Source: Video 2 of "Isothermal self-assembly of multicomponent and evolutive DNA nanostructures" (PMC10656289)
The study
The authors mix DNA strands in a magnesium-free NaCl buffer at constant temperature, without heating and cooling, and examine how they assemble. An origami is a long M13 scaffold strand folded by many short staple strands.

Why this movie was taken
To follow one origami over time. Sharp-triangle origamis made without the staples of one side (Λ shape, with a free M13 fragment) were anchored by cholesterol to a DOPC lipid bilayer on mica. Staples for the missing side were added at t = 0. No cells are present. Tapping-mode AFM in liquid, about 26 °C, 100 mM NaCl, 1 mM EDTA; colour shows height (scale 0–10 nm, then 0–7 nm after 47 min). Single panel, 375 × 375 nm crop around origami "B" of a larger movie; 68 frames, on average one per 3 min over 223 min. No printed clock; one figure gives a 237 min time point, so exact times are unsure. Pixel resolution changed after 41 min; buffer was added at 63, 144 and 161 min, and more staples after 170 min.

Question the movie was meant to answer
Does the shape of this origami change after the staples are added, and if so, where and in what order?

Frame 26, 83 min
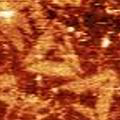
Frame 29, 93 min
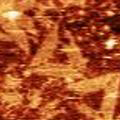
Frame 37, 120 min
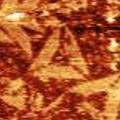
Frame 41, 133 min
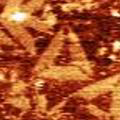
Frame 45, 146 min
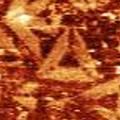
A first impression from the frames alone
One joint of the new side opens and closes for over two hours while the other mostly holds. Seen: the upper seam is bridged at about 126-130, 136, 153, 173-183, 190-193, 200, 206 and 213-223 min and open in between, often changing within one scan. The lower-arm joint stays joined, apart from a doubtful gap at 163 min. Openings began before the buffer additions at 144 and 161 min, and the seam was already narrowing before staples were added after 170 min. Inference: the bridging contacts at this corner may sit near their melting balance in 100 mM NaCl at about 26 °C, so a nearly finished origami would keep sampling open and closed states. Missing staples, strain or pulling by the probe could do the same.

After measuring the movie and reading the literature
One origami corner stays open, then closes late
In one DNA triangle completed under the microscope, one new corner looked open in 19 of 25 scans between 87 and 168 minutes but in only 1 of 16 scans after that, a change that came at about the time fresh staple strands were added.

Three tests that would settle the cause cannot be run from the files: trace against retrace, force dependence, and a control without the bridging staples. What follows is one corner of one origami.

A sharp-triangle origami is three trapezoids joined at each corner by four short bridging staples. The first reader saw one new corner open and close for two hours while the other held. I fitted the triangle in each frame and compared both new corners with the original Lambda corner.

Seen: in frames 28-68 the upper corner was open in 20 of 41 scans, against 1 of 41 at each other corner. It was open in 9 of 10 scans at 87-117 min, 1 of 5 at 120-134 min, 9 of 10 at 137-168 min, 0 of 8 at 171-195 min and 1 of 8 later. The original corner did not change at the 168/171 step. The first opening, and the reopening at 137 min, came before the 144 min buffer addition.

This is a few long states with five counted transitions, not steady flicker. The seam was not narrowing before the new staples: it was 9.3 nm wide at 168 min and 2.8 nm at 171 min, and the Methods add A-side staples after 170 min.

Several measurements weaken the contrast. Mean seam depth is the same at all three corners. The lower-right joint also narrowed at the step, with bright material over it. Some other tracked corners vary as much in depth as this one, and one changed nearly as much at the step. The step was picked after looking, and neighbouring frames are correlated, so its p value is too small.

Untested: why. Half-bridges of 11 nucleotides have calculated melting temperatures of 12-40 C, and others attribute ruptured vertices to these staples. But the original corner, with bridges of similar calculated strength, stayed shut. That leans towards missing bridging staples, later resupplied, rather than a complete corner at its melting balance. The reversals before any resupply count the other way, and tip, imaging and salt effects remain open.

Fig. 4b shows this origami up to 155 min, and the passages I read do not discuss the corner. The nearest paper I opened, PMC9163702, already identifies the vertices as the weak points. What is left as new is one corner followed scan by scan. No other movie opened repeats it (0 of 3).

Next: add the four bridges of one corner separately, log the time, and score trace and retrace.

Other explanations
1. A fully stapled corner near its melting balance (about 20%). For: half-bridges of 11 nt with calculated free-strand Tm 12-40 C at 40 nM and 0.1 M Na; weak vertices are known; reversals occurred before any resupply. Against: the similarly weak native vertex was steady; variation within states is only slightly above its noise. The Tm values ignore tethering and stacking.
2. Tip disturbance (about 12%). For: HS-AFM tips can break strong bonds on origami; the upper seam crosses the fast scan axis. Against: the native vertex is unaffected; other upward-pointing corners averaged less open. No trace/retrace or force data, so untested.
3. Imaging change after about 170 min (about 13%). For: streaks and lower contrast in frames 53-62, the lower-right joint changes too, and the other corners shift slightly on average (-0.013, p = 0.048). Against: the native vertex is unchanged.
4. Salt changes from evaporation and refilling (about 10%). For: partial bridging at 117-134 min came before the 144 min refill. Against: reopened by 137 min; no clear step at 161 min. Salt was not measured.

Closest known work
Nearest: PMC9163702 (opened), same triangle type: vertices most sensitive, attributed to short bridging staples with low Tm. Differs: guanidinium, dry end-point images, no time course.
PMC8399889 (opened): Mg-free AFM; triangles part at the vertices because of low-Tm bridging staples. Differs: population counts.
PMC7229852 (opened): simulated triangle with two metastable shapes, barrier lowered by leaving out four staples. Differs: those staples bridge the middle seam of one trapezoid; states are concave up or down.
PMC7496922 (opened): HS-AFM tips break streptavidin-biotin bonds on origami.
PMC9268156, PMC4560778 (search openings only): motion and lattices of origami on bilayers.
Left as new: one corner of one origami followed scan by scan through open and closed states during isothermal completion.

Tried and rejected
Repeated or spliced frames: none near zero difference in four movies. Measurement noise alone: mid-arm pseudo-seams 0.035 +/- 0.033 against about 0.13 in seams, and a steady native vertex. A general closing after staple addition: not seen on average in 45 other corners. A weaker sequence at one new corner: B-A and A-C sums almost equal. A fixed chemical corner: B and D open on opposite-handed corners if all lie the same face down, which was not tested. A script error was fixed in a check. Could not be run: trace against retrace, force dependence, salt measurement, bridge-omission control.

